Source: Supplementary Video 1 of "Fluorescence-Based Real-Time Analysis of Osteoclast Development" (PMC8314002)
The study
The authors set up fluorescence assays to follow mouse bone marrow cells in culture as they are driven towards osteoclasts, large multinucleated bone-resorbing cells, with macrophage cultures run in parallel.

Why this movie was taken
It demonstrates time-lapse imaging of the assay called FRAMCO1.1. All cells carry both Ctsk-Cre (Cre recombinase expressed from the cathepsin K locus) and the mTmG reporter. Cells make red membrane-targeted tdTomato by default; Cre recombination switches the reporter to green membrane-targeted eGFP, so green reports that the cathepsin K gene has been active. Top row (MPh): macrophage culture, M-CSF only. Bottom row (OC): osteoclast culture, M-CSF plus RANKL. Columns, left to right: tdTomato, eGFP, merge. One frame every 60 min at 37°C and 5% CO2; the printed clock (hours:minutes since RANKL was first added) runs from 48:00 to 122:00. Scale bar 100 µm. Background was corrected for bleaching.

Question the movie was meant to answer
In each culture, does red or green fluorescence change over time, when, and in cells of what size and shape?

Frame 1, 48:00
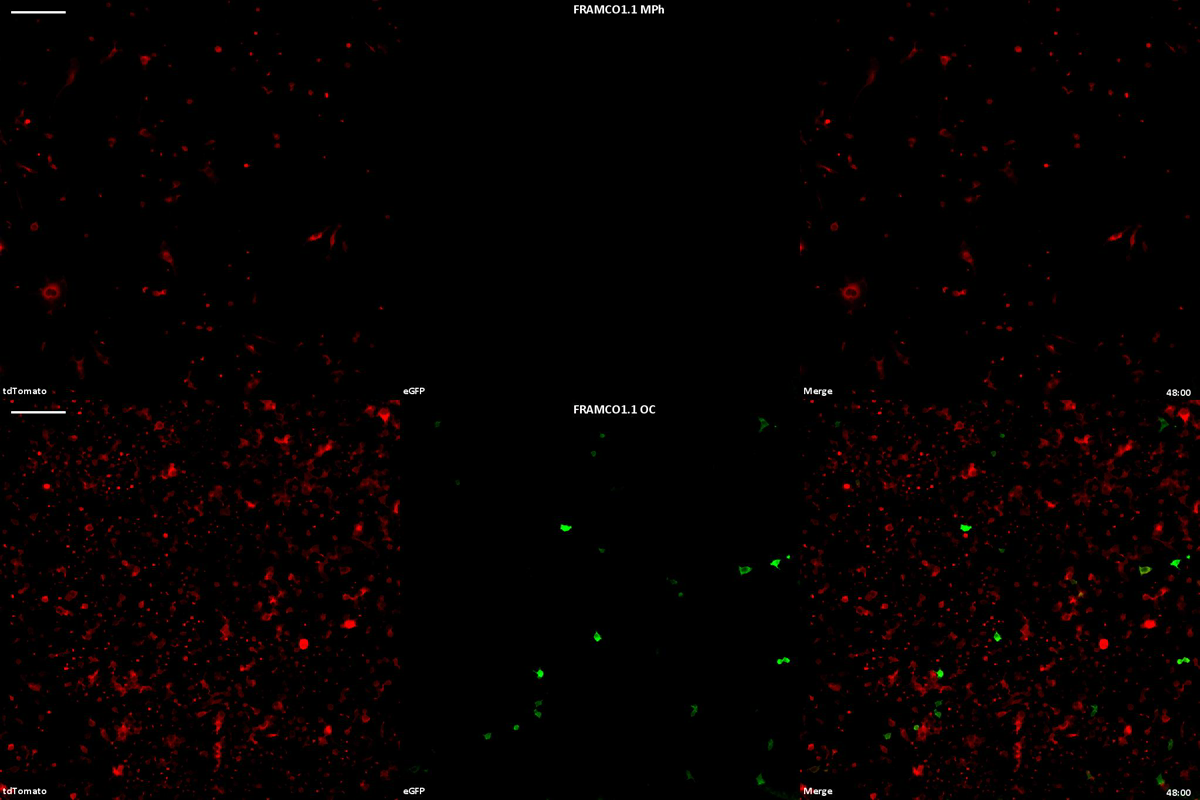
Bone marrow precursors of the monocyte-macrophage lineage survive and proliferate on M-CSF. When RANKL is added, it engages RANK and, as known from other work, drives NFATc1, which switches on osteoclast genes including cathepsin K and the fusion machinery that builds multinucleated cells. Here the cathepsin K locus also drives Cre, which permanently cuts tdTomato out of the reporter and starts membrane eGFP. The eGFP signal is therefore a heritable record that the locus has been active, not a live readout, and it lags behind the gene. The experiment asks whether switching needs RANKL, and whether it precedes or follows fusion.

At 48 h the macrophages are sparse, rounded or elongated, with one large spread cell, and none shows detectable eGFP. The RANKL culture is crowded with small tdTomato cells, and a scattered minority, roughly two dozen, already carry eGFP. These are compact or angular cells about 10 to 20 µm across, so the locus has fired in cells that look mononuclear, before any obvious giant cell exists. Their brightness varies: dim cells have probably recombined recently, and a few still hold both proteins, as expected while old tdTomato turns over. Bright cells lacking visible tdTomato probably switched earlier. The denser field in the RANKL culture cannot by itself be credited to RANKL.

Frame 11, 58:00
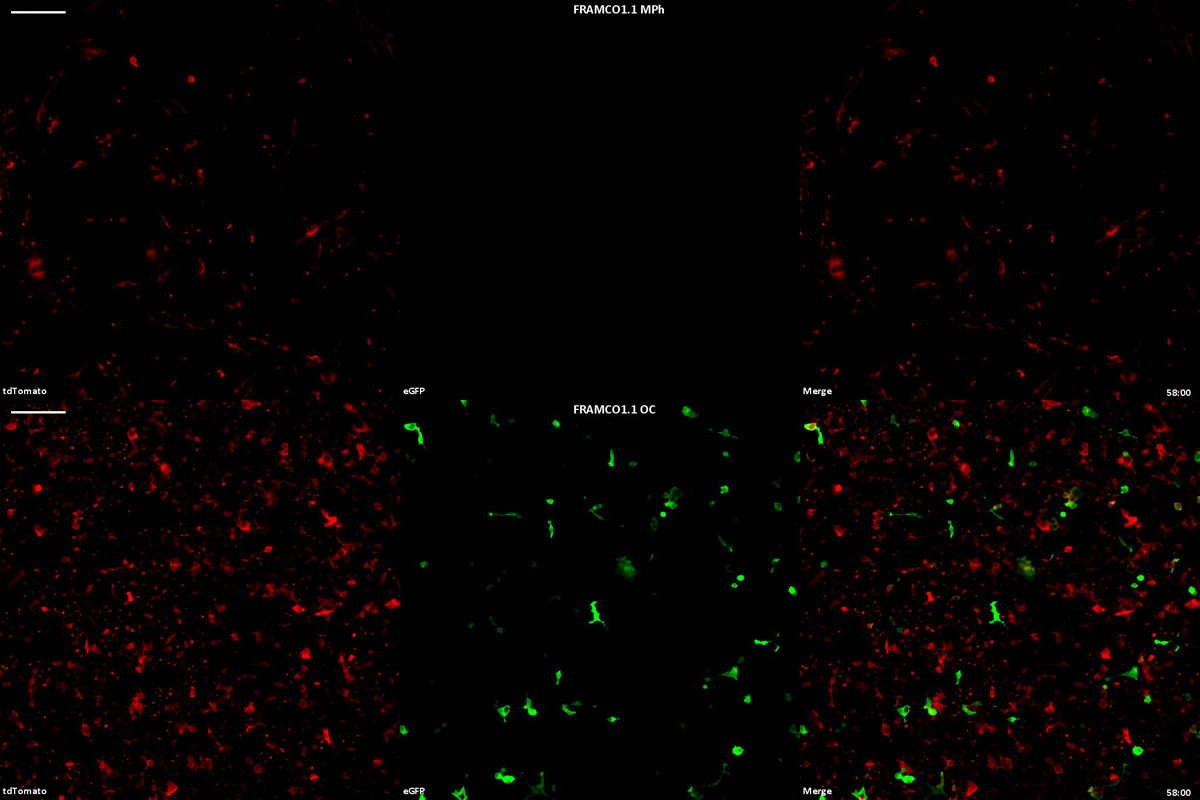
RANKL-treated precursors are now activating the cathepsin K locus in growing numbers. Detectable eGFP cells stay near two dozen until about 50 h, then climb to about 40 by 52 h and nearly 60 by 58 h, about two and a half times the starting number. The scatter suggests that each precursor reaches the threshold on its own schedule. Division of already switched cells could add to the count, since recombination is inherited, but no division can be followed here: a close pair of bright round cells at 56 h was already two separate elongated cells at 52 h that then rounded up. Most neighbours still carry only tdTomato.

The eGFP cells are motile, turning from compact to spindle-shaped or branched within hours, and most remain small enough to be mononuclear. By 58 h, a few wider patches, about 40 µm across, hold dim eGFP together with tdTomato. These could be early fusions sharing membrane, but a spread, newly switched cell or overlapping cells would look similar.

Macrophages on M-CSF alone move and elongate yet show no eGFP, consistent with switching needing RANKL.

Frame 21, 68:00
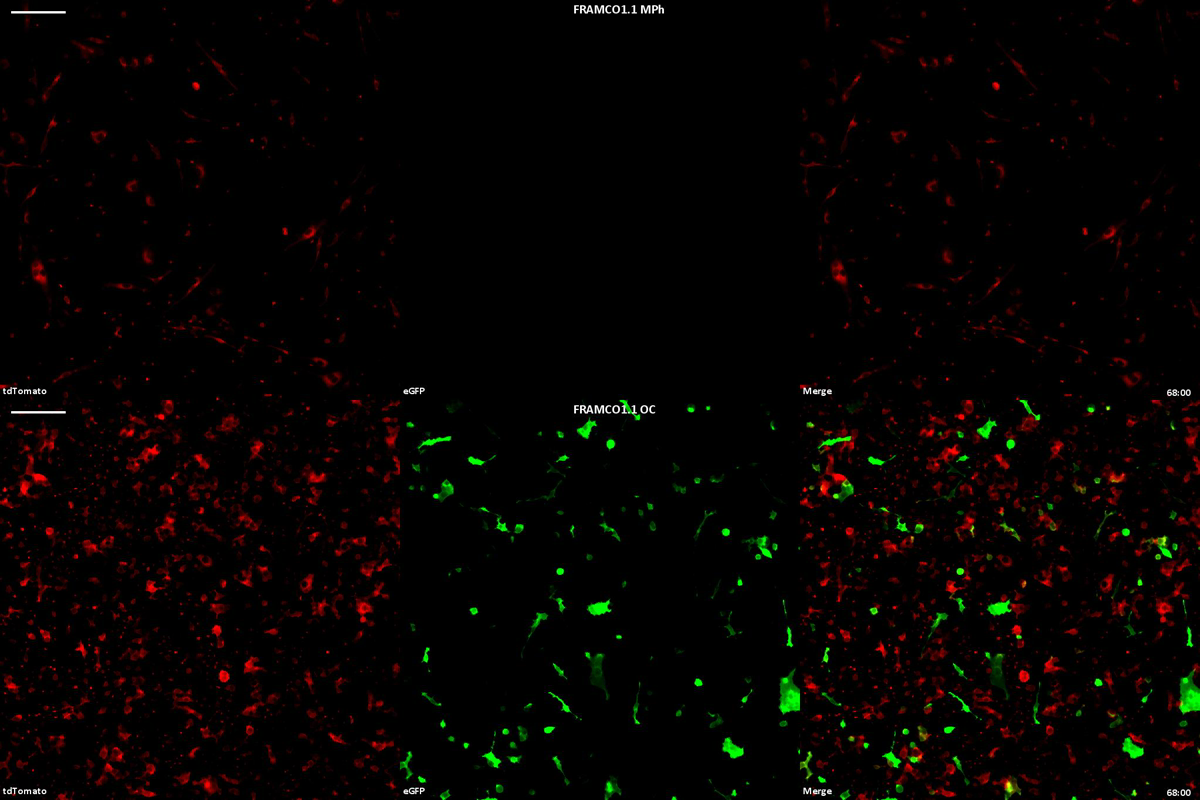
RANKL-treated cells are now probably beginning to form larger bodies, though fusion is not yet shown. At the right edge of the field, several bright eGFP cells gather by about 61 h, and by 64 h one continuous body stands there. Its visible part is largest at 66 h and extends about 85 µm along the field edge at 68 h, with more of it outside. Clustered cells replaced by one body within hours fit fusion, but a tapered cell projects in from beyond the edge at 63 h, so a large cell migrating into view would look the same, and nuclei are not visible. Little tdTomato shows in it, so if cells fused, the partners had mostly switched already.

The dim mixed patch from 58 h spreads until 61 h, then contracts through a wedge at 62 h into a compact, much brighter cell by 63 h. Both eGFP and tdTomato become more concentrated, so spreading had probably thinned its signal, and dimness alone need not mean recent recombination, as I suggested earlier.

Smaller eGFP cells keep accumulating at about the same pace as before, from nearly 60 to more than 90, among a tdTomato majority. The macrophages elongate but still show no eGFP.

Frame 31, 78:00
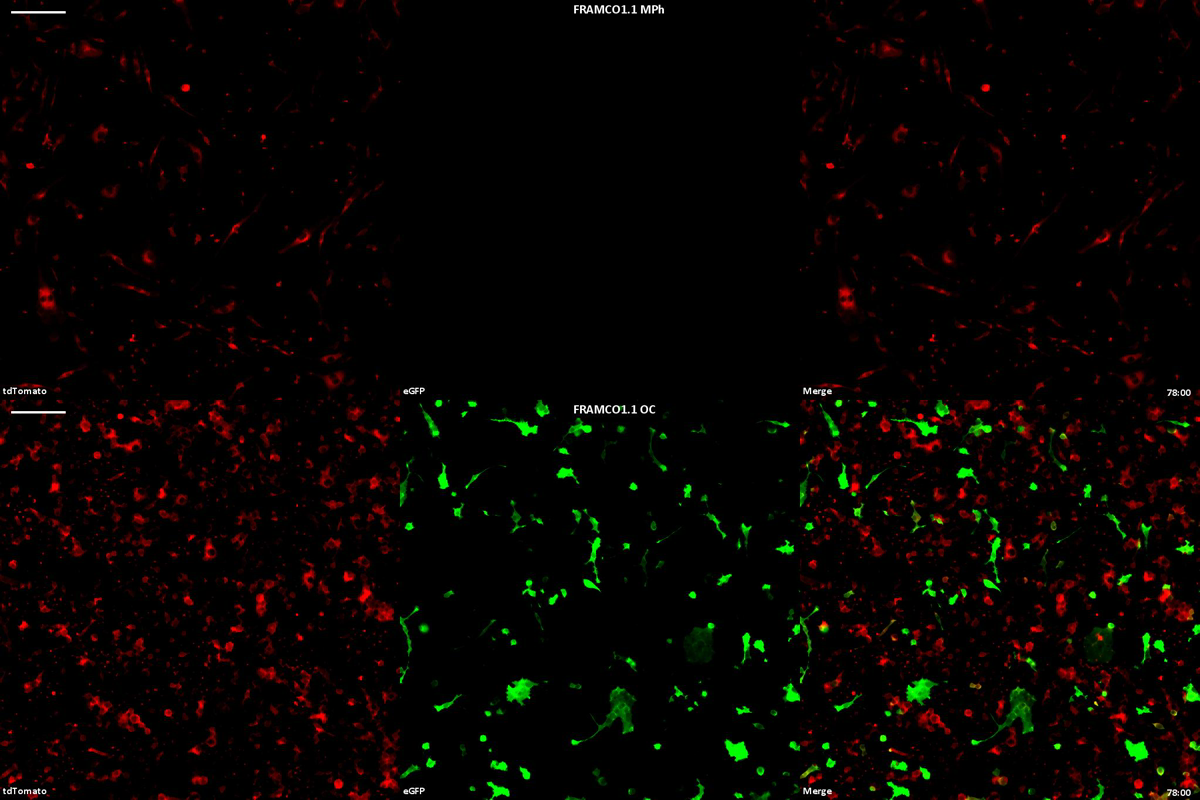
RANKL-treated cells that have already switched are changing shape quickly, and the strongest fusion candidate now forms from dim eGFP cells near the field's lower middle. One of them bends into a crescent by 73 h and branches by 75 h, while a second, more compact cell and a third, dimmer one lie below it. At 76 h the third cell stretches toward the second. By 77 h one lobed body about 130 µm long stands in their place and the third cell is gone, so those two have probably fused, although one may merely have moved away.

The crescent is still separate from this body at 77 h, so it is not a partner. It shrinks by 78 h to a small cell with both eGFP and tdTomato, while a very thin eGFP disc about 60 µm wide lies nearby. The disc may be a cell that spread out from the crescent or a separate arrival. Low eGFP in such cells is probably spread over a wide membrane.

The large body at the right edge weakens my earlier fusion reading: it draws into a branched shape by 70 h and only a small bright cell remains in view by 73 h, so spreading, or cells crossing the field edge, may explain its size.

Small eGFP cells increase modestly among many tdTomato-only cells. Macrophages continue moving and elongating without detectable eGFP, still consistent with switching needing RANKL.

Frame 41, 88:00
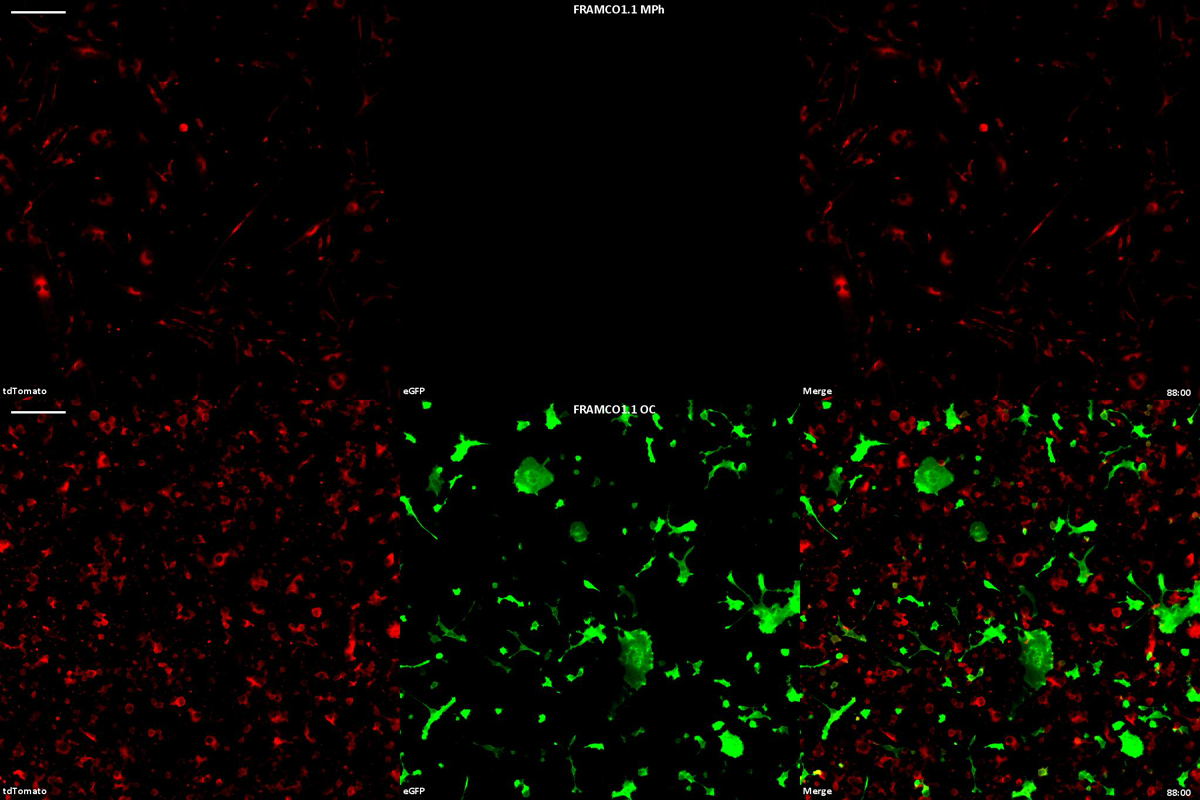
RANKL-treated cells are now assembling into larger, flattened bodies, and the clearest fusion so far happens near the right edge. The thin, dim eGFP cell seen from 77 h drifts there, still recognisable by a small bright cell riding on it. At 85 h a much larger, brighter body expands to its side and a thin process reaches it; at 86 h the two are broadly continuous with a smooth gradient, and by 87 to 88 h the formerly dim region has more than doubled in brightness. Membrane eGFP appears to have flowed into it, as fusion predicts; contraction may contribute, but overlap would not spread into its outlying processes.

In the upper part of the field, two or more bright, branched eGFP cells stand close together at 85 h. One continuous body replaces them by 86 h, then rounds into a disc about 75 µm across by 88 h. Cells that commit to fusion may therefore merge within about an hour, although a single cell flattening cannot be excluded here.

The lower-middle body persists, contracting, elongating and spreading again to about 110 µm long. The small cell with both proteins touches it at 80 h, and from 81 h a mixed patch lies inside it, so it has probably taken in a partner still carrying tdTomato.

All the giant candidates carry eGFP, so cathepsin K activation still appears to precede fusion. Many small cells remain tdTomato-only, suggesting the response is heterogeneous. Macrophages show no eGFP and no comparable giant cells.

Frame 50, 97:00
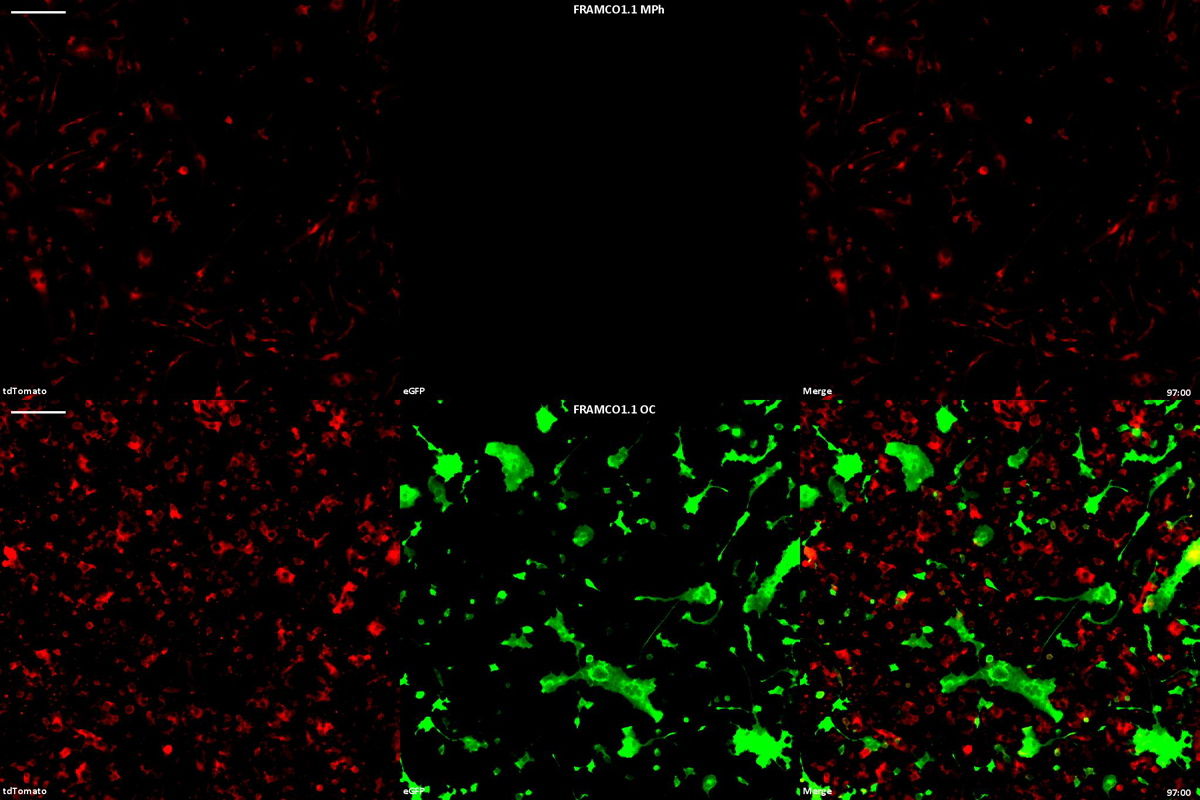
RANKL-treated cells now give strong evidence of fusion, as an existing giant cell appears to recruit an already switched neighbour. A bright, branched eGFP cell stands against the lower-middle body from about 90 to 94 h, bridging to it briefly at 92 h, while that body contracts and sends out long processes. By 96 h two flattened bodies lie side by side, and by 97 h they form one continuous cell about 230 µm long, roughly as large as the two together. Prolonged contact followed by rapid merging suggests that flattening and membrane apposition precede fusion, though close overlap remains possible. The ring-like eGFP inside could be internal membrane around nuclei or an overlying cell.

The giant that formed at the right edge pulls free of the edge by 92 h, narrows into a branched cell and migrates to the lower right. At 96 h it lies beside a compact round eGFP cell and a star-shaped one; by 97 h a single lobed body over 100 µm wide occupies the place of all three, so they have probably fused within the hour.

Another large body appears at the right edge and overlaps strong tdTomato, so it may be merging with an unswitched partner or merely covering one. The upper disc becomes a polarised crescent without shrinking, more like migration than further fusion. Macrophages remain without eGFP.

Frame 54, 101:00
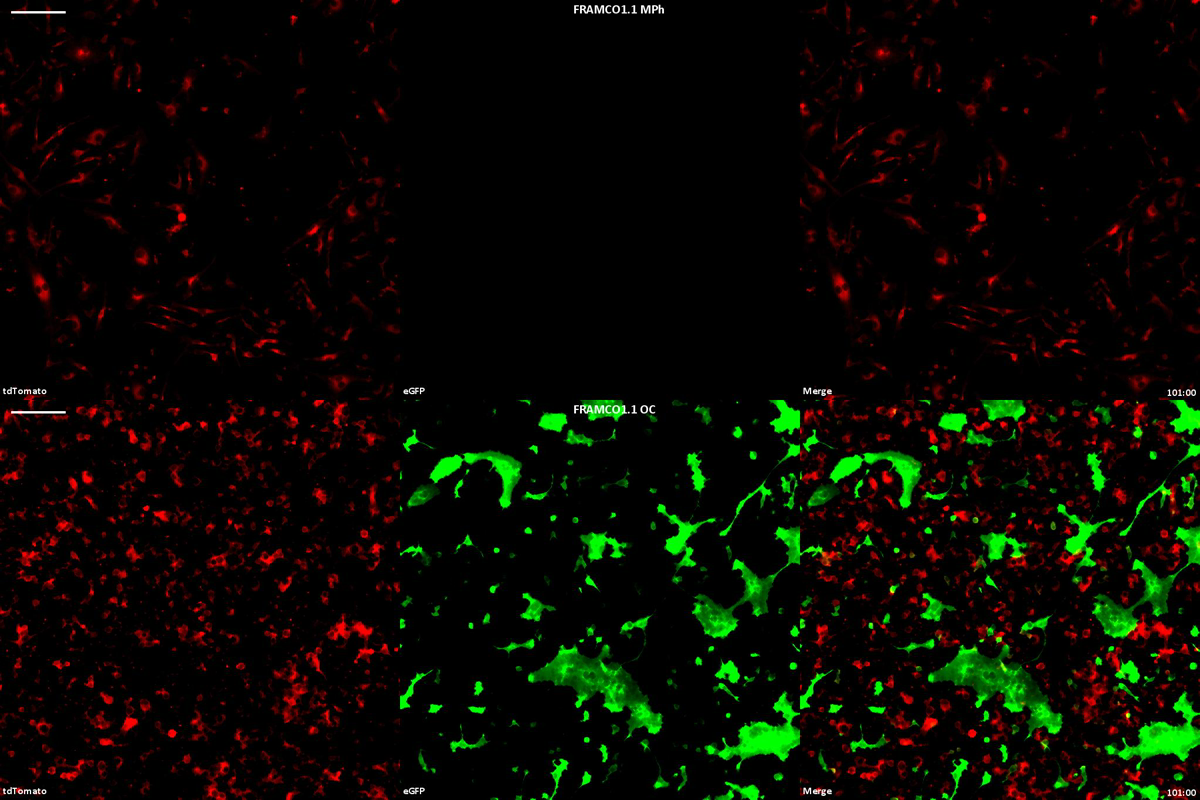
RANKL-treated giant cells now stay merged and keep meeting new partners. The lower-middle body remains one continuous cell for four hours while its outline changes, which strengthens fusion over overlap. Its internal ring is gone by 98 h, replaced by a shifting mesh of eGFP, so the ring was probably a passing cell or transient fold. A bright eGFP cell lies at its lower tip at 99 h, and by 100 h the giant continues into a lobe there, probably by recruiting it. The giant is now about 260 µm long.

The large body at the right edge meanwhile pulls apart. At 97 h its dimmer, meshed lobe is continuous with a brighter part at the field edge; by 98 h only a neck joins them, and by 101 h a thin strand, so fission or a failed merger is possible. On the lobe's other side a long-tailed cell rounds up by 98 h; the two approach, and by 101 h a narrow neck seems to join them. The upper crescent likewise draws into an arch that touches a brighter neighbour. The sharp brightness difference there suggests their membranes have not mixed.

The strong tdTomato overlap at the right edge disappears by 98 h, so that was more likely a cell lying over or under the giant than the merger I suggested. Many neighbours remain tdTomato-only, and macrophages still lack eGFP.

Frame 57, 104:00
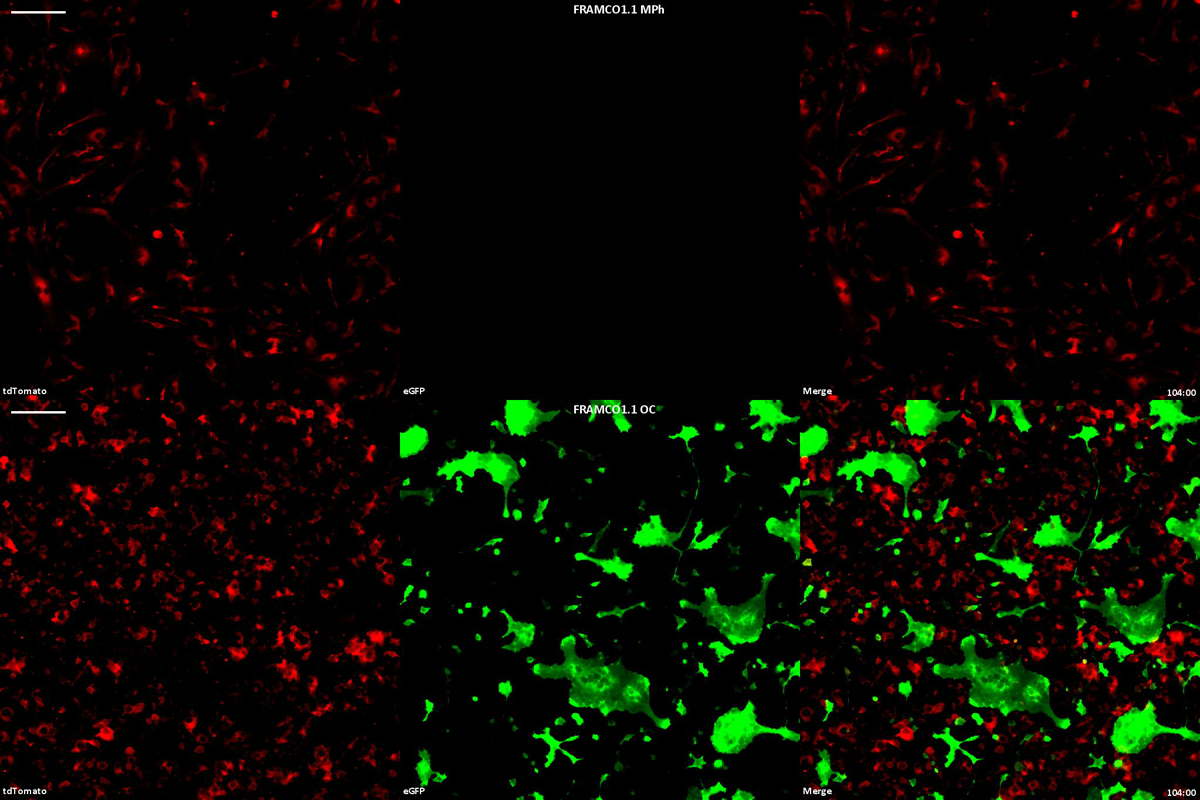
RANKL-treated osteoclasts now complete a merger that can be followed step by step. The two eGFP cells near the right edge, joined by a narrow neck at 101 h, pull together so that they sit side by side at 102 h, still differing in brightness. By 103 h they form one continuous body of more even intensity, and by 104 h it moves as a single crescent about 130 µm wide. The evening out suggests that membrane eGFP has mixed, so fusion probably takes one to two hours after close apposition.

The upper arch and its brighter neighbour also become continuous by 102 h. Their sharp boundary softens into a gradient, so the separation I noted at 101 h was probably only temporary.

The lower-middle giant reshapes without clear growth; dark rounded spots within its eGFP mesh could be nuclei or vacuoles. The lower-right giant draws into a bright disc with a tail, more like contraction than new fusion. Many tdTomato-only cells remain, and macrophages still lack eGFP.

